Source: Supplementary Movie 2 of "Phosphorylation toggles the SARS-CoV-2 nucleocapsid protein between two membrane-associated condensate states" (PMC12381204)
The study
The authors reconstitute condensates in vitro from purified N, unmodified or phosphorylated in vitro with the kinases SRPK1 and GSK-3β (pN), plus viral RNA. They test how the condensates behave at membranes, modelled by giant unilamellar vesicles (GUVs; DOPC, DOPE, DOPS and Ni-NTA lipids) with or without tethered fragments of viral membrane proteins. No cells are present.

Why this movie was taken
It is the condition with pN (40 µM) and RNA of the first 1000 bases of the viral genome (300 nM), and GUVs carrying no viral membrane protein fragment. Optical tweezers hold condensates around the GUV at the centre of the field, move them to its surface, and are then used to try to pull them off. Single greyscale widefield view, without colour-coded markers. 2 frames per second; the printed clock runs from 00:00 to 01:57 (min:s). Scale bar 10 µm.

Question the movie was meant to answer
How, if at all, do pN and RNA condensates interact with a GUV membrane lacking viral membrane protein fragments, and does the shape of either change?

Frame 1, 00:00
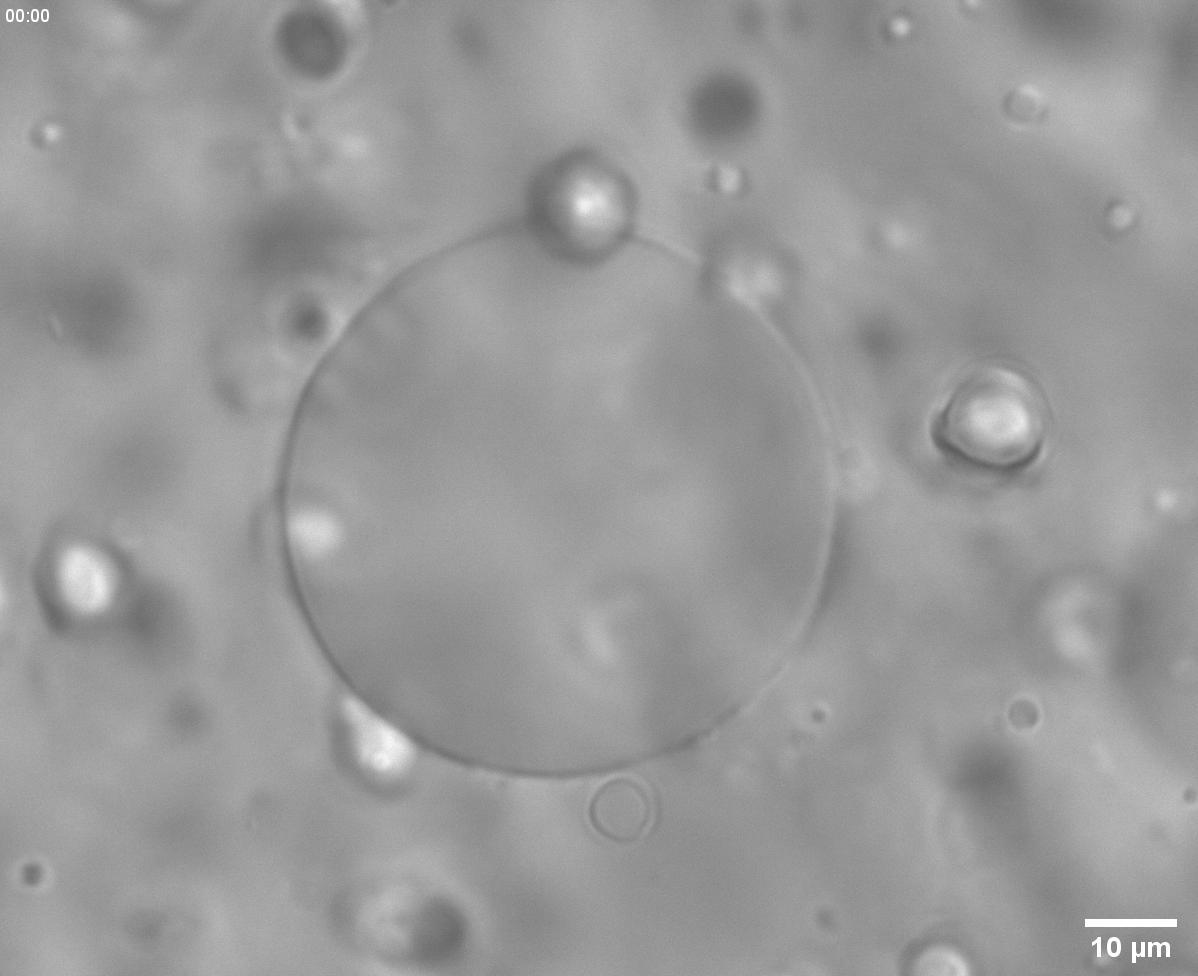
The system is a minimal stand-in for a step of coronavirus assembly, in which N packages the viral genome and must engage a membrane. Multivalent contacts among pN molecules and between pN and RNA draw them into dense droplets. In other work, phosphorylation of N's serine/arginine-rich linker, or mutations that mimic it, makes condensates less viscous (PMC7820290, PMC11180338). It weakens RNA binding by the isolated linker, although full-length N still bound this same 1-1000 RNA as tightly (PMC11180338). In infected cells, the M protein is thought to recruit N to membranes. Here no M or other viral fragment is present, so any attraction must come from the lipids themselves, for example from negatively charged DOPS or the Ni-NTA headgroups. Bringing droplets to the GUV and then pulling tests whether they wet the bilayer, and whether adhesion and droplet surface tension can bend it.

At the start, the GUV, about 60 µm across, has a smooth, nearly circular outline, so its membrane shows no large-scale deformation. Refractile bodies, probably pN/RNA condensates, already lie at its rim. The one at the top is round and overlaps the membrane, while the one at the lower left seems to lie along it with a tapered edge, hinting at wetting. Overlap in a widefield projection does not prove contact, and the bright body just inside the rim could lie above or below the equator. A faint small disc also sits against the membrane on the side facing the nearest large condensate. Pulling will distinguish adhesion from mere proximity.

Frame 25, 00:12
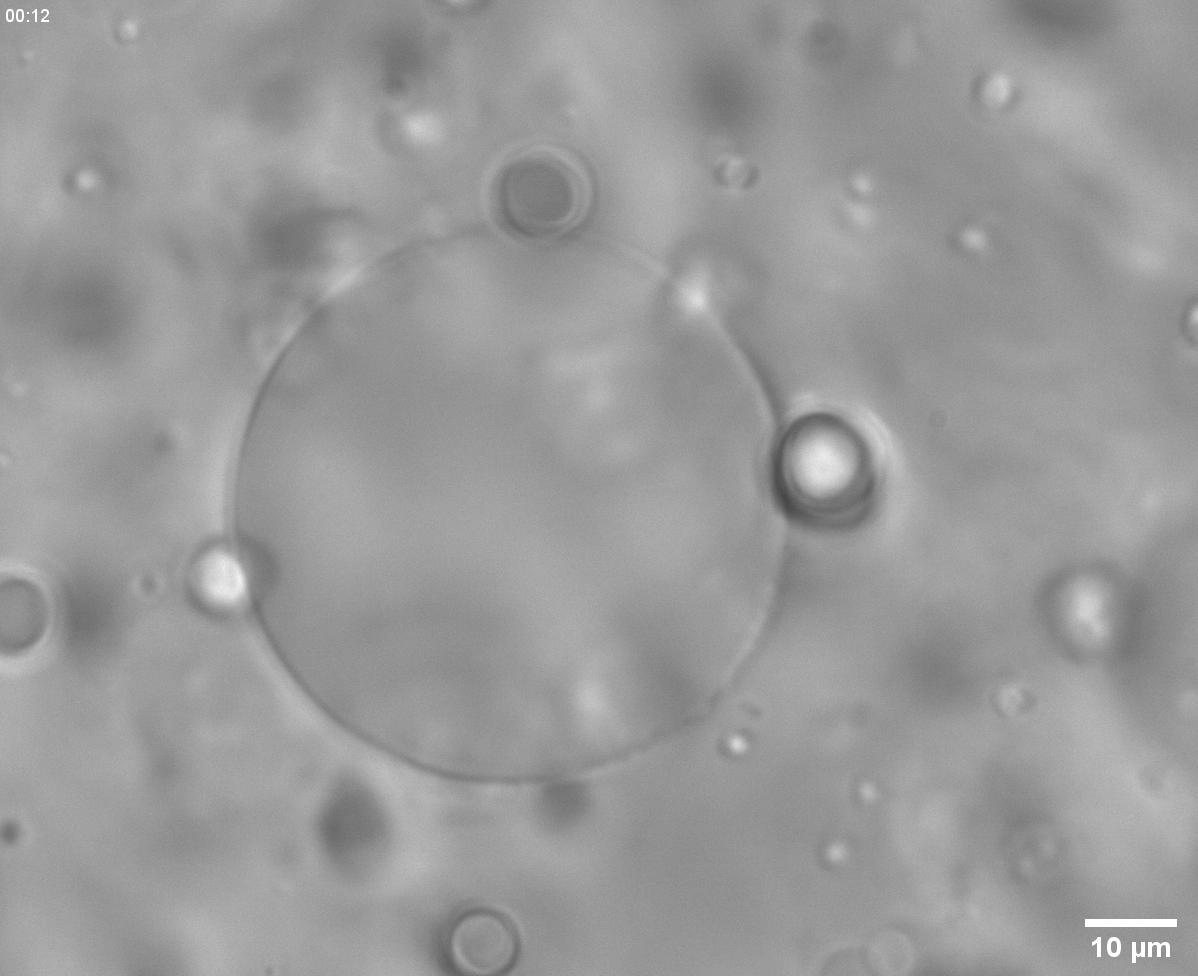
Tweezers now bring a pN/RNA condensate to the bare bilayer, and this first test shows no strong adhesion. The condensate to the right reaches the rim at about 00:08, is separated from it again by 00:10, and is back in contact at 00:12. Each push slides the whole GUV about 5 µm away, and it returns when the load ends, so the vesicle gives way as a free body before its membrane visibly bends. In between, the gap reopens with the GUV round and no visible membrane tether. Around the current contact, droplet and vesicle both keep their curvature, so wetting is not evident, though the contacts are too brief to rule out slow or weak attachment.

The lower-left body drifts clear of the rim and resolves as a droplet with a smaller lobe, perhaps a second droplet, so the earlier hint of wetting there looks wrong. The bright body formerly inside the outline moves out across it, most simply an external condensate slipping over the vesicle's curved surface. Several droplets also pass through focus, probably by sinking, which suggests that they are not firmly anchored to the lipids.

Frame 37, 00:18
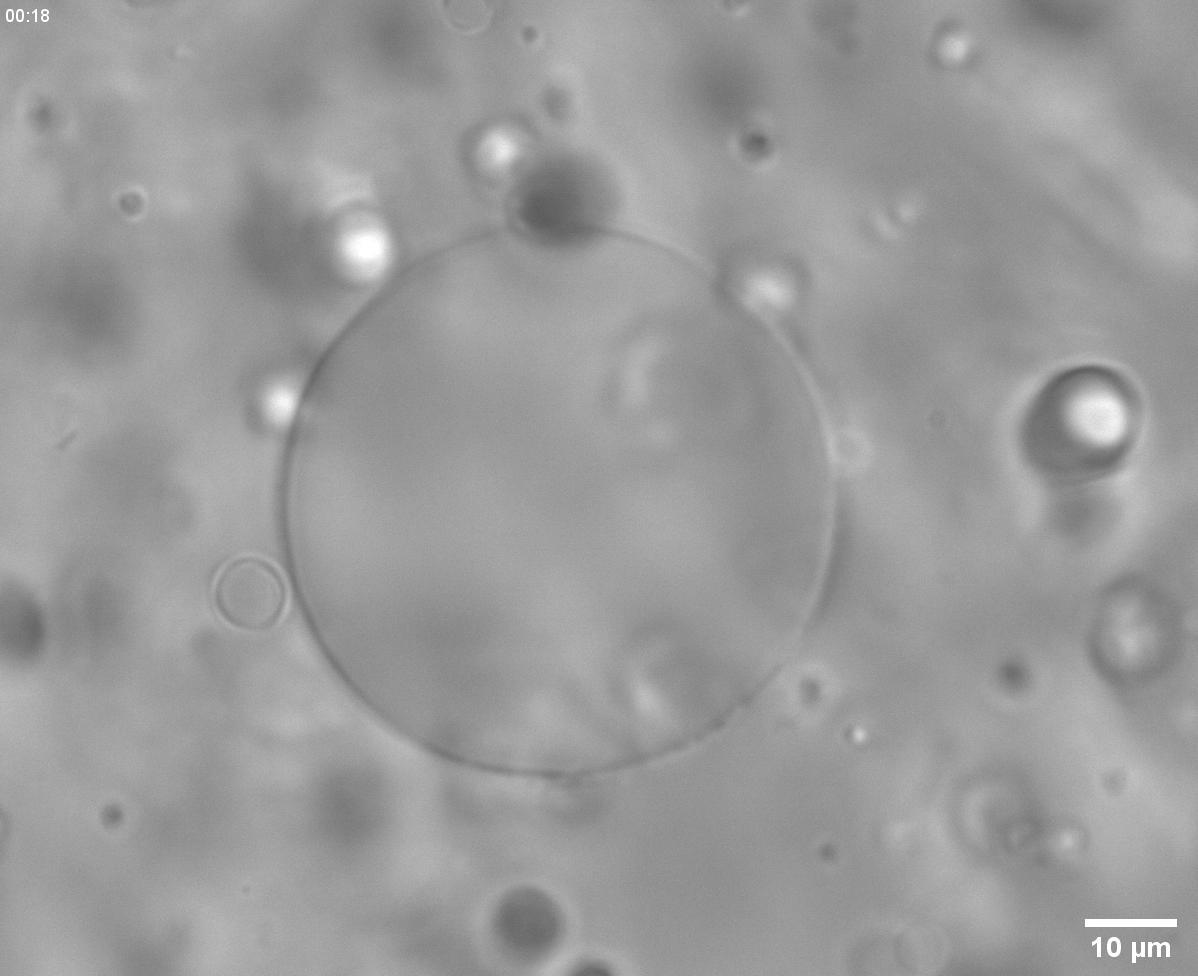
The bare bilayer lets go of the pN/RNA condensate twice more, so whatever attraction exists is weaker than the trap. At 00:13 the trapped droplet still touches the GUV while the bright trapping-side highlight has shifted outward. By 00:14 it stands some 20 µm away. It returns to the rim by 00:17 and is clear again at 00:18. After each release the droplet is compact and the GUV round, with no visible bridge. A faint small disc at the contact site was already there before the first droplet arrived, so it is neither a pulled tether nor residue; it may be a defocused droplet or a small attached vesicle.

The vesicle nonetheless yields as a whole, moving about 4 to 6 µm after the withdrawn droplet and back when it is pressed. Distant condensates shift less during withdrawal, so the following motion may combine weak, brief adhesion with hydrodynamic drag.

The body that slipped out across the vesicle's left rim is now a smooth circle beside the membrane, as expected of a droplet that has not wetted it. The separate lobed droplet at the lower left keeps its pear shape as it blurs, so if two droplets are joining there they round up slowly.

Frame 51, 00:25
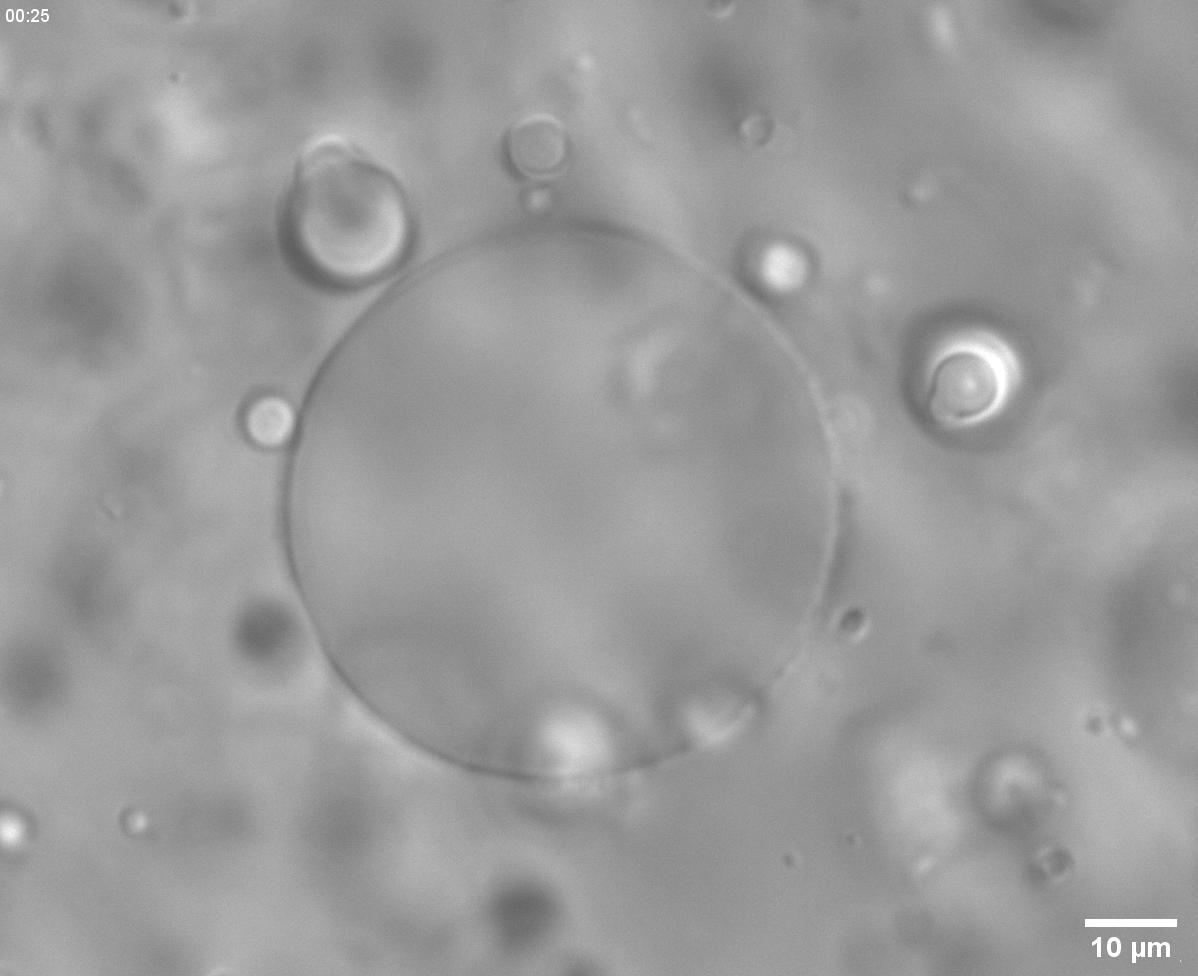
A second, smaller pN/RNA condensate now repeats the test, and the bare bilayer releases it too, so poor adhesion is not peculiar to the first droplet. That droplet leaves view by 00:19. The new one, about 7 µm across, appears well outside the GUV at 00:20, reaches the rim at 00:22, is clear by 00:24 and stands roughly 10 µm away at 00:25. It comes off round and the vesicle keeps its contour. Its small membrane-facing lobe at 00:24 is probably not drawn-out material, since a similar body accompanied it before contact. The larger ring around it at 00:25 may be another droplet caught by the trap.

Untrapped condensates around the vesicle pass from bright to sharp to dark while the membrane stays in focus, supporting sinking past the bilayer rather than anchoring. The faint disc persists beside the membrane at the contact site. Because it was present before any contact, it says nothing about whether the trapped droplets leave material behind.

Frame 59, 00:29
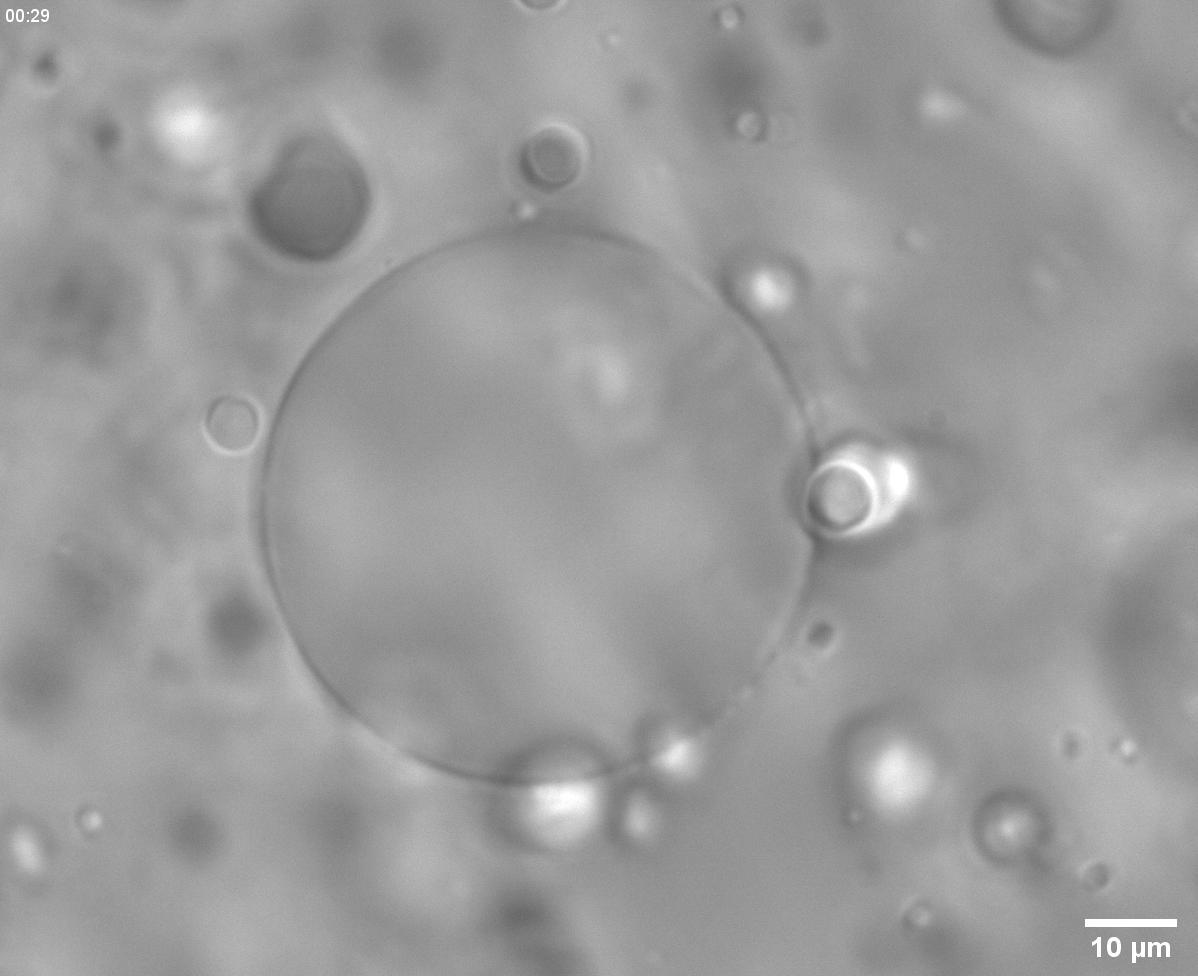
The bare bilayer is now pressed again by the trapped pN/RNA condensate, and the GUV yields mostly by sliding rather than by wrapping it. The droplet hovers off the rim until 00:27, meets it by 00:28, and by 00:29 the whole vesicle has moved about 2 to 3 µm away from the push. The membrane stays nearly circular. The droplet stays round and overlaps the outline by only about 1 µm, which could be a shallow dent or simply projection, so neither spreading nor engulfment is evident. Its bright companion now sits on the side away from the membrane. This fits a second droplet caught in the trap, though it could be partly an optical effect.

The large untrapped condensate at the upper left carried a distinct lobe at 00:25 to 00:26 and looks more nearly round by 00:28. Two droplets are probably coalescing over a few seconds, although it also leaves focus. It had nearly touched the rim and now drifts clear, as does the small one at the left, which argues against strong lipid attraction. Flow from the moving vesicle may help push them, but adhesion does not hold them. Withdrawal will test the present contact.

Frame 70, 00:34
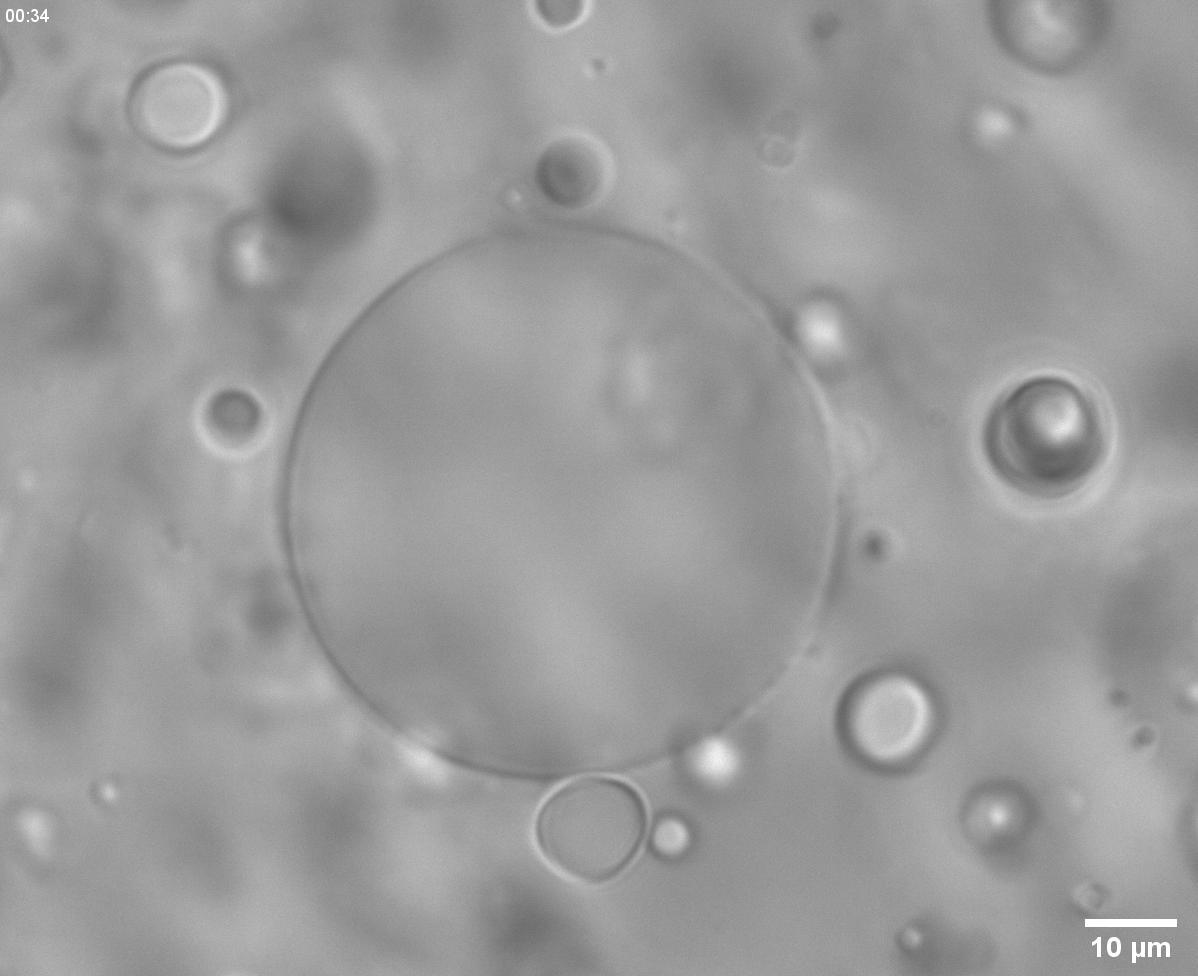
The bare bilayer releases pN/RNA condensate twice more, now including a larger body, so a bigger potential contact still gives no trap-resistant adhesion. By 00:30 the trapped body is clear of the rim and appears as a round condensate about 12 to 13 µm across. The small droplet and its companion may have coalesced, as liquid droplets can, but fusion itself is not seen and crescents inside the body leave overlapping droplets possible. It is pressed back to the rim at 00:32, stays there into 00:33, and by 00:34 stands about 16 µm away, without a visible tether or lasting dent. The GUV shifts about 5 µm with the push and back on withdrawal, staying nearly circular.

Below the vesicle, an untrapped condensate comes into focus while moving outward to the rim, as expected if it sinks over the GUV's curved surface. Its outline is slightly angular, but the adjacent membrane keeps its curve, so touching without clear wetting fits best. The faint disc beside the membrane is still there after these releases, as it was before the first contact.

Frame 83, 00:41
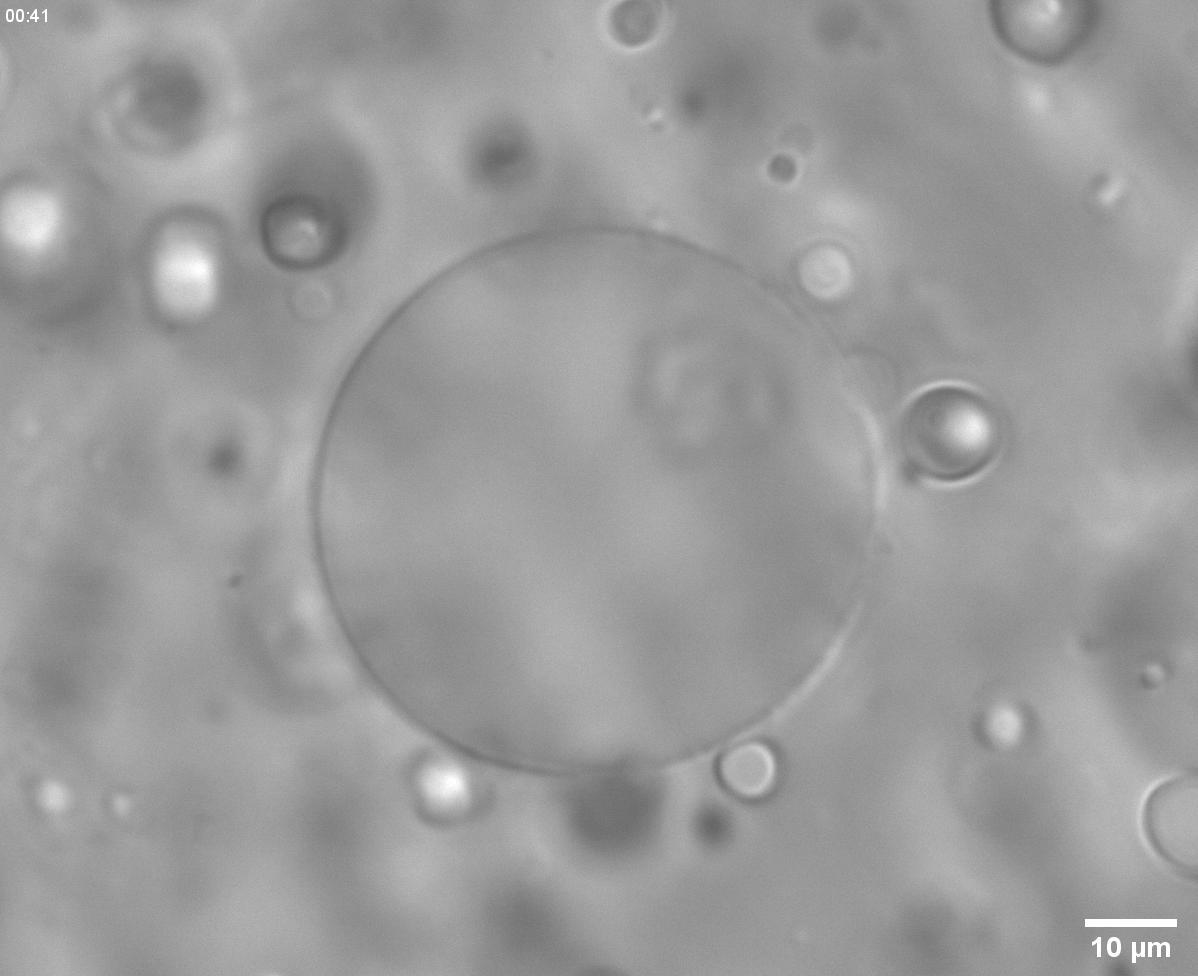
The bare bilayer meets another pN/RNA condensate, about 10 µm across, and again fails to hold it. The previous trapped body is out of view by 00:35. The new one is well clear of the vesicle at 00:38, reaches the rim by 00:40, and stands roughly 2 to 3 µm off it, round, at 00:41, with no clear tether.

The GUV follows the withdrawal by about 2 to 3 µm. Untrapped condensates on both its near and far sides shift by similar amounts, so fluid drag could account for much of this motion, though brief weak adhesion may add to it. The vesicle is no more elongated than the slight oval it already showed while the droplet was away, so this release leaves no measurable stretch.

The condensate below the GUV loses its angular outline by 00:35, then blurs while staying beside the rim, arguing against lasting shape change by wetting. One at the upper right drifts off the rim untrapped, while another at the lower right comes into focus there, still round.

